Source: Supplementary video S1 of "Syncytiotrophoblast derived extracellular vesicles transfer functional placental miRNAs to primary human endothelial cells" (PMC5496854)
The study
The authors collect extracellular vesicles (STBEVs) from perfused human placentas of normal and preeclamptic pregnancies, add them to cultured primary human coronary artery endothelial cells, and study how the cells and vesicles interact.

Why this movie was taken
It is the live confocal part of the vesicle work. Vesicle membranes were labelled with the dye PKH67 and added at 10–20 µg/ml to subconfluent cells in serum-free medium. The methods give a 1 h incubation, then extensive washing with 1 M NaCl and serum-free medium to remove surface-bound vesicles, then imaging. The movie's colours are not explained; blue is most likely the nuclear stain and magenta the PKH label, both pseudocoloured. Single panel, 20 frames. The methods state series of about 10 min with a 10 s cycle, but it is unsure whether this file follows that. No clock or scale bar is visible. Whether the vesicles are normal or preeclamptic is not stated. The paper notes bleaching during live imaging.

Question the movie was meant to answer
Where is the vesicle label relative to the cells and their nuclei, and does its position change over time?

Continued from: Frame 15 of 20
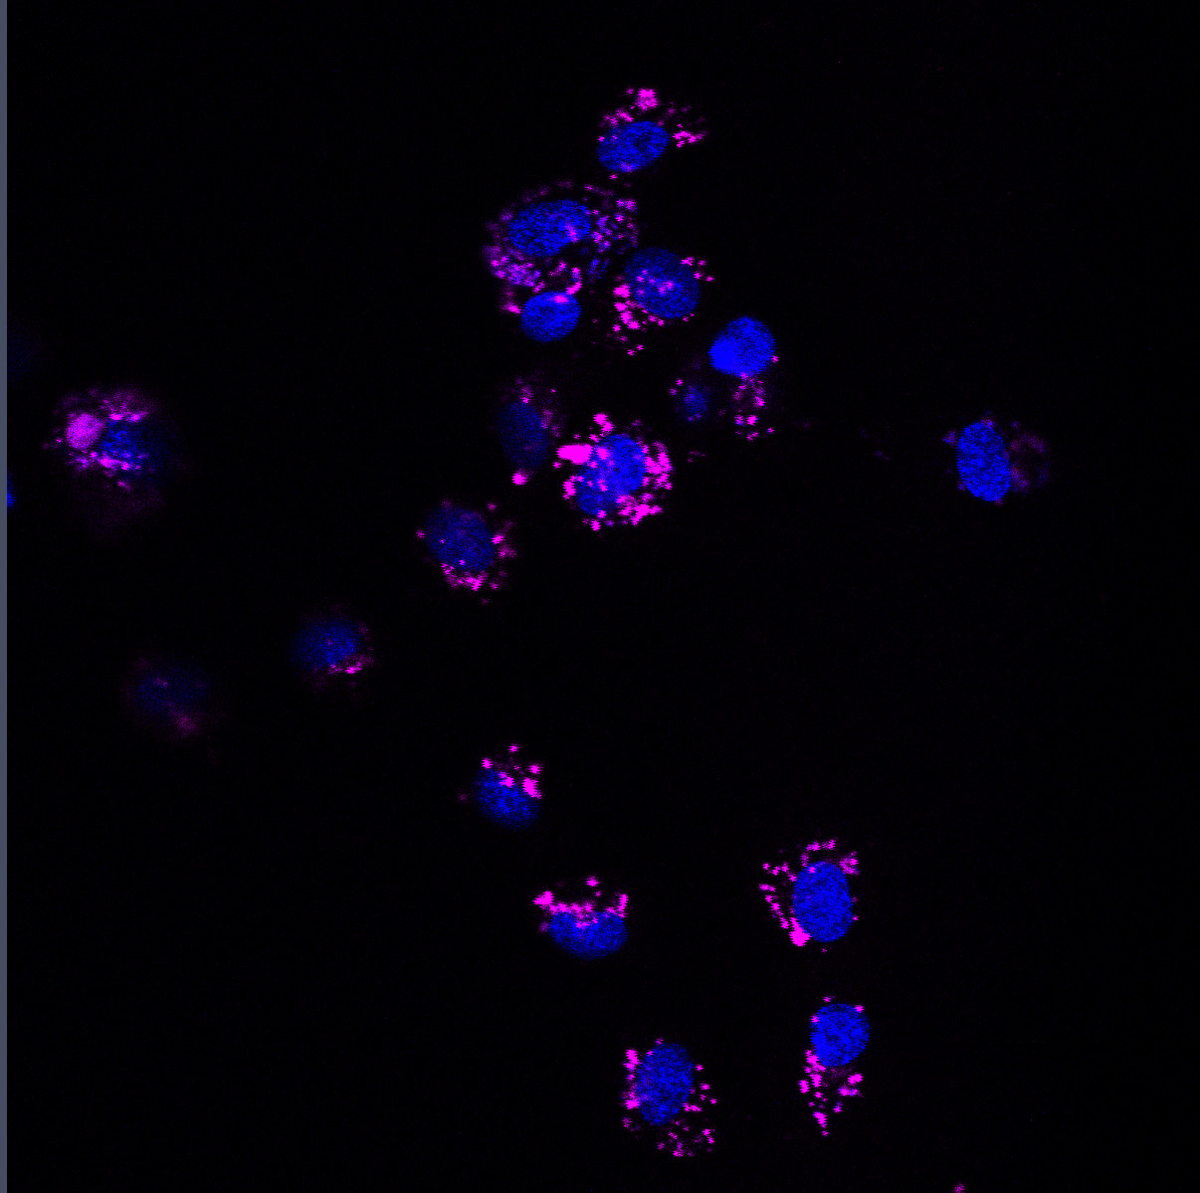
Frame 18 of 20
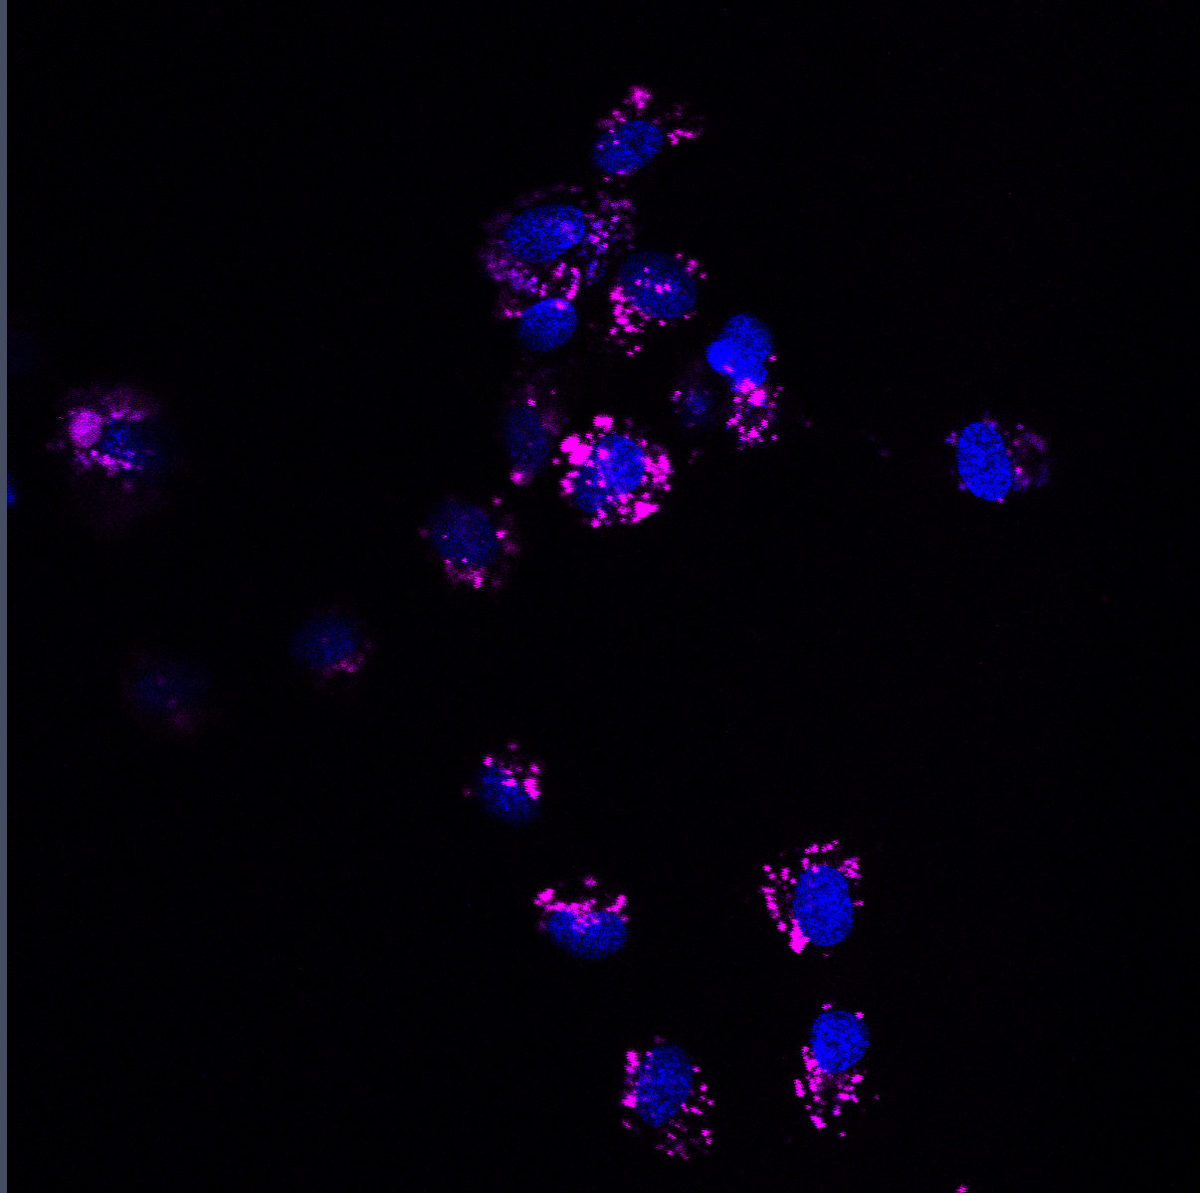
The region beneath the sparsely labelled round nucleus changes most: its PKH67 pool nearly doubles in signal, the nucleus becomes pear-shaped, and an extra lobe of nuclear signal then reaches into the pool. Part of the jump at frame 18 is focal, because almost every other nucleus dims at once, the chain-end ones by about a quarter, while the far isolated nucleus and its label brighten. The pool was already growing at frames 16–17 while the rest of the field was steady, so this cell, or a neighbour beneath it, is probably also moving through the optical plane. The smooth lobe could be part of the same nucleus, an overlapping nucleus or condensed chromatin; without a death marker, apoptosis is only a guess.

In the heavily loaded cell, the long first clump rounds up into two touching bodies by frame 17, and the loose cluster on the opposite side of the nucleus, present from the start, tightens into a compact clump. That suits late endosomes or lysosomes crowding together; fusion cannot be told from close packing, and the change of depth at frame 18 may add to it. Elsewhere the pools stay perinuclear, with no net flow or proven nuclear entry.

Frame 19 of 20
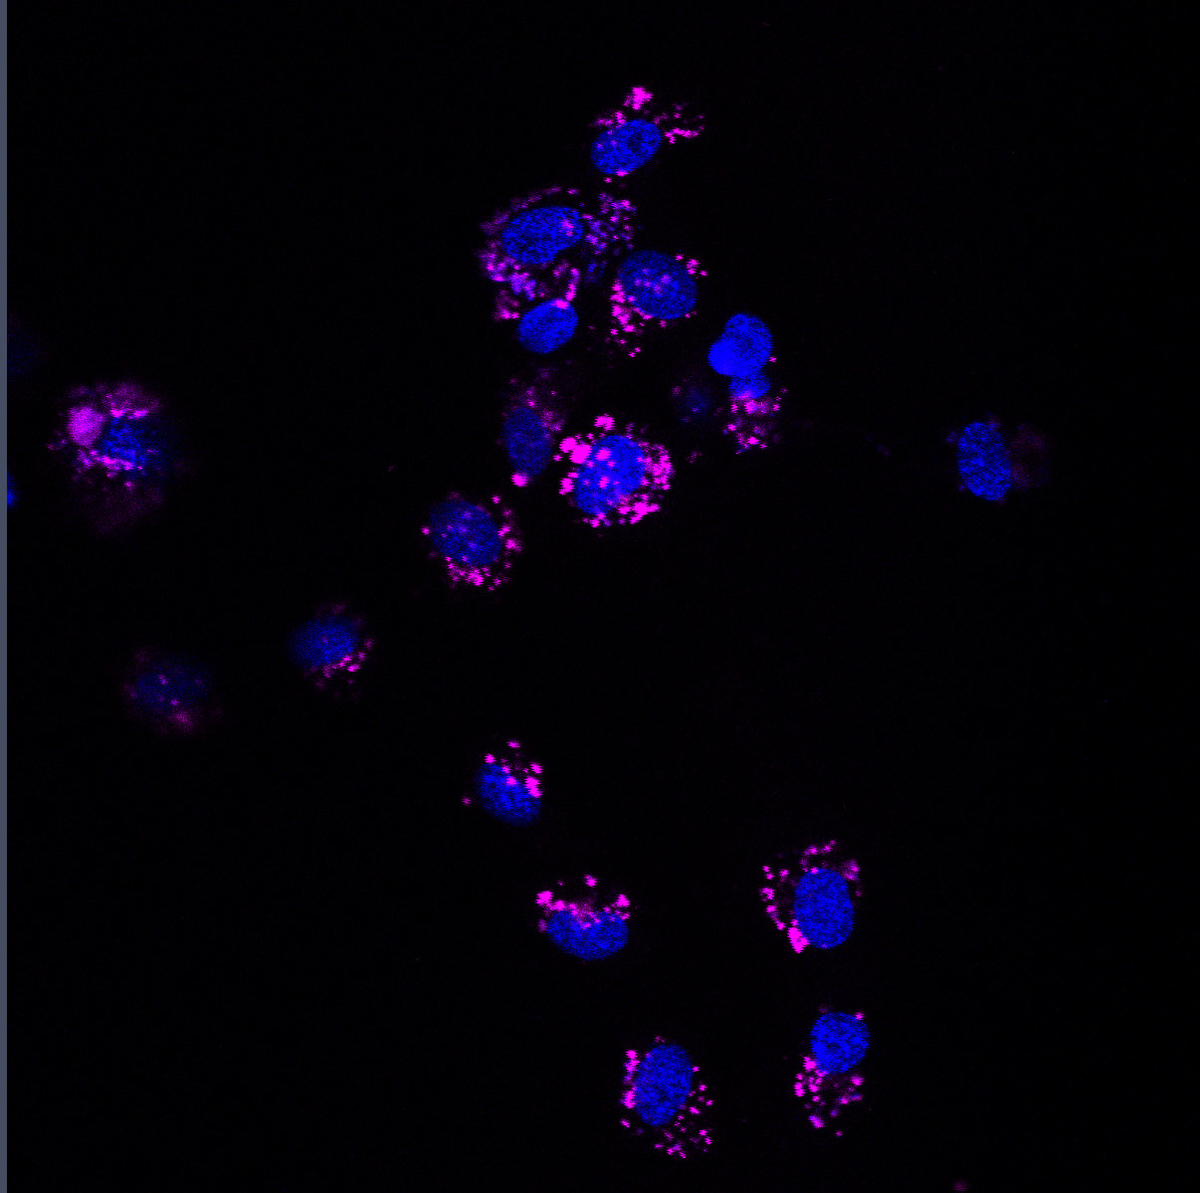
The endothelial cells keep their PKH67-labelled membrane beside the nucleus, and most of the change here comes from which depth of each cell is in focus. Almost all nuclei brighten together, and the chain-end cells regain nuclear detail and distinct puncta, while the far isolated cell loses both. Bleaching or degradation would not reverse like this.

The heavily loaded cell's second clump now resolves into smaller adjoining spots, and the two bodies of its first separate more clearly. Fusion therefore gains no support: these are more likely crowded late endosomes or lysosomes that can separate, or that look merged at some depths.

In the upper group, one nucleus sharpens while the puncta across it fade, which suits vesicles above or below it. In the heavily loaded cell, spots over the sharper nucleus stay bright, so location there is unresolved.

The lobed nucleus keeps its shape, and its lower lobe is now more distinctly pinched and about twice as bright, so it was no one-frame artefact. The shared change of depth may account for part of that gain. Overlapping nuclei or nuclear fragmentation remain possible.

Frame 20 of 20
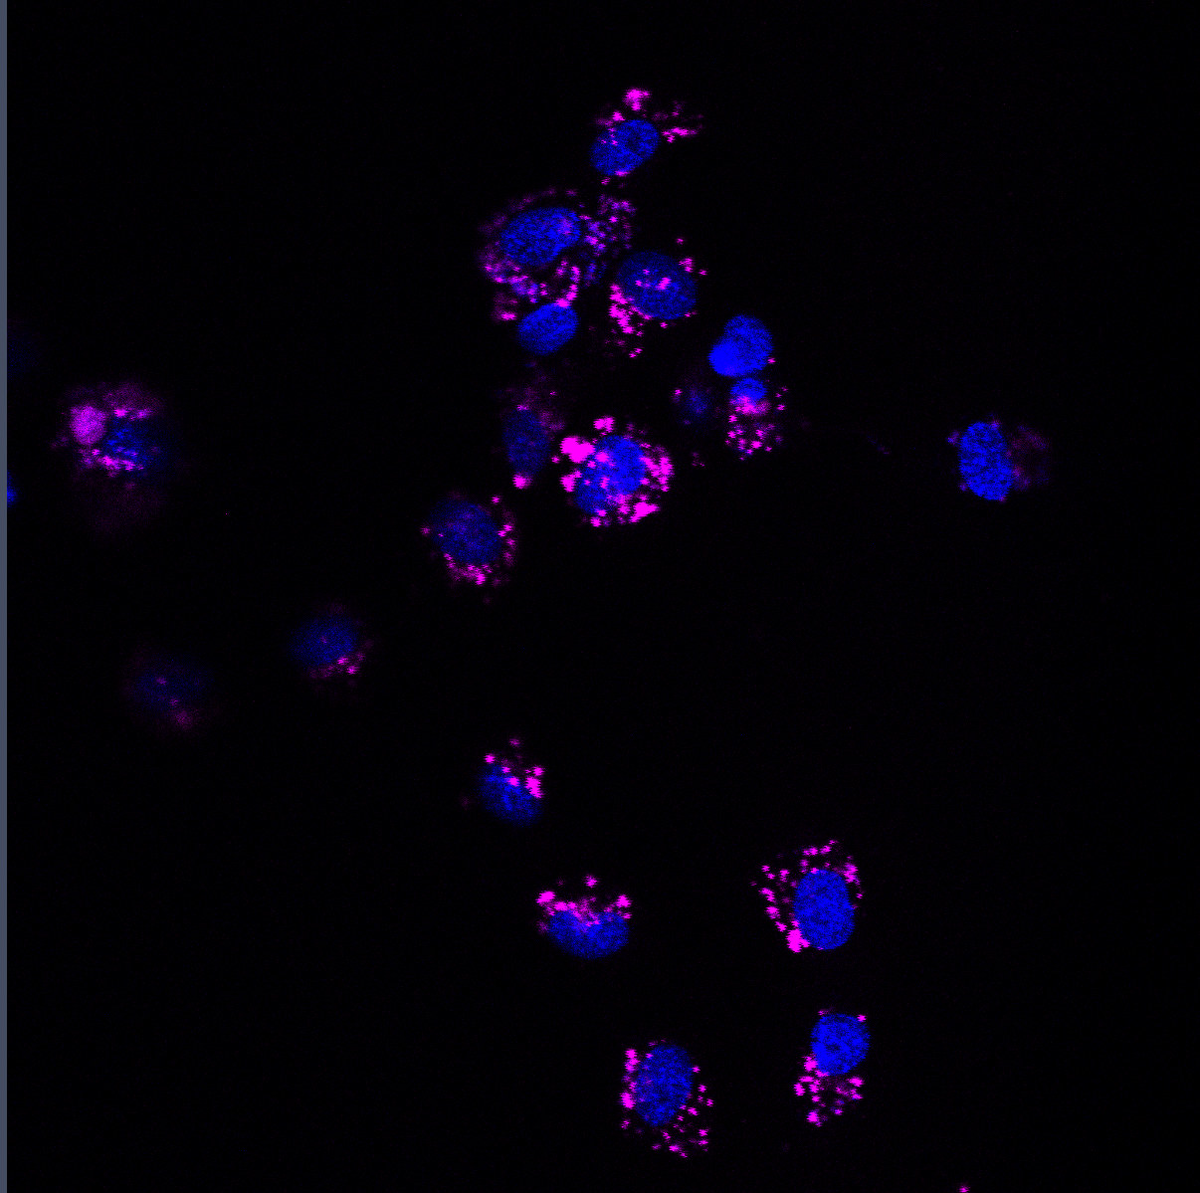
The endothelial cells end the movie with PKH67-labelled membrane still in discrete perinuclear compartments, with no net travel. The clearest change is at the lobed nucleus: a dark gap now separates its lower lobe, which lies as a small rounded body, about half the width of the nucleus above, against sharpened PKH67 puncta. The body gains nuclear signal again while most other nuclei dim, so it is not simply following the shared change of focus. It is more likely the tip of a second cell's nucleus coming into the plane with its own vesicle pool than an extension of one nucleus, although a nuclear fragment, or a link outside the plane, remains possible.

In the upper group, puncta over one nucleus brighten as that nucleus dims, reversing the last change. This again suits endosomes or lysosomes above or below it rather than inside. The heavily loaded cell's first clump looks merged again, so its apparent splitting was not lasting. Puncta return beside the far isolated nucleus, so focus still explains such losses better than degradation. Nuclear entry and lysosomal identity remain unproven without depth sections and organelle markers.

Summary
Coronary artery endothelial cells take up placental vesicles. In other endothelial cells, PKH-labelled vesicles collect near the nucleus (PMC6296015) and reach lysosomes and trans-Golgi within about an hour (PMC13052107). By frame 1 most cells already hold PKH67 in discrete perinuclear puncta, often on one side of the nucleus, so entry and most inward transport probably preceded the movie. Times can only be given as frames.

From frames 1 to 20 the pools persist while their compartments shuffle: a curved row, already hooked at frame 4, opens partly by frame 12; one spot in the dim cell beside the heavily loaded one more than doubles in area over frames 4–8 and stays large; the heavily loaded cell's clumps tighten, separate and merge again (frames 16–20). Short motor-driven moves among late endosomes or lysosomes would explain this. Several nuclei, including those in the upper group, the chain and the lowest cells, shift in different directions by up to about 0.4 of a nuclear length with their pools, and the topmost nucleus turns, so the cells are probably creeping. Most nuclei brighten and dim in unison (brighter at frames 3, 7 and 19, dimmer at 5, 9 and 18) while the far isolated cell does the opposite, which shows changing depth rather than degradation.

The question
The movie answers this partly. Location in projection is clear: in frames 1, 7, 12, 18 and 20 PKH67 lies mainly in puncta beside or around nuclei, with little between cells. Relative to the nucleus, the pools show local regrouping but no net inward or outward flow; in the cells measured, the label's mean distance from the nuclear centre stays nearly constant. The exception is the pool below the sparsely labelled round nucleus, whose signal rises about fourfold, far more than the shared focus changes elsewhere. Membrane, or a second cell, entering the plane is likelier than delivery.

The movie does not show uptake, because the cells are loaded at the start. Spots overlapping nuclei (frames 1–20) could lie above, below or inside. PKH67 may also mark dye aggregates or transferred dye.

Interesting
1. In the large upper-group cell and the isolated cell with a big labelled body, many PKH67 compartments also carry signal in the nuclear-stain channel (frames 1–20). Bright puncta in the heavily loaded cell carry little, so simple bleed-through from PKH67 is unlikely. Lysosomes may trap the stain, the vesicles may bring DNA, or it is autofluorescence. The overlap is fairly certain, its cause is not. Test with unstained and single-dye controls, DNase-treated vesicles and LysoTracker.

2. That isolated cell keeps a labelled body, a sizeable fraction of its nucleus, from frame 1 to 20, elongated at first and rounder later. It could be a swollen lysosome, a macropinosome or an engulfed cell fragment. Persistence is certain, identity is a guess. Test with LAMP1, dextran and electron microscopy.

3. The sparsely labelled round nucleus gains a lobe and then a separate small body beside a vesicle pool (frames 18–20). A second nucleus entering the plane is likelier than fragmentation, with low confidence. Test with depth stacks, a membrane marker and a caspase reporter, comparing normal with preeclamptic vesicles and no vesicles.

4. A very faint beaded strand runs from beside that nucleus partway to the far isolated cell, carrying a little PKH67 at nearly fixed places (frames 1–20). It may be a retraction fibre or a tunnelling nanotube; nanotubes pass lysosomes between endothelial progenitor and endothelial cells (PMC3164368). No transfer is seen. Test with an actin or membrane marker.

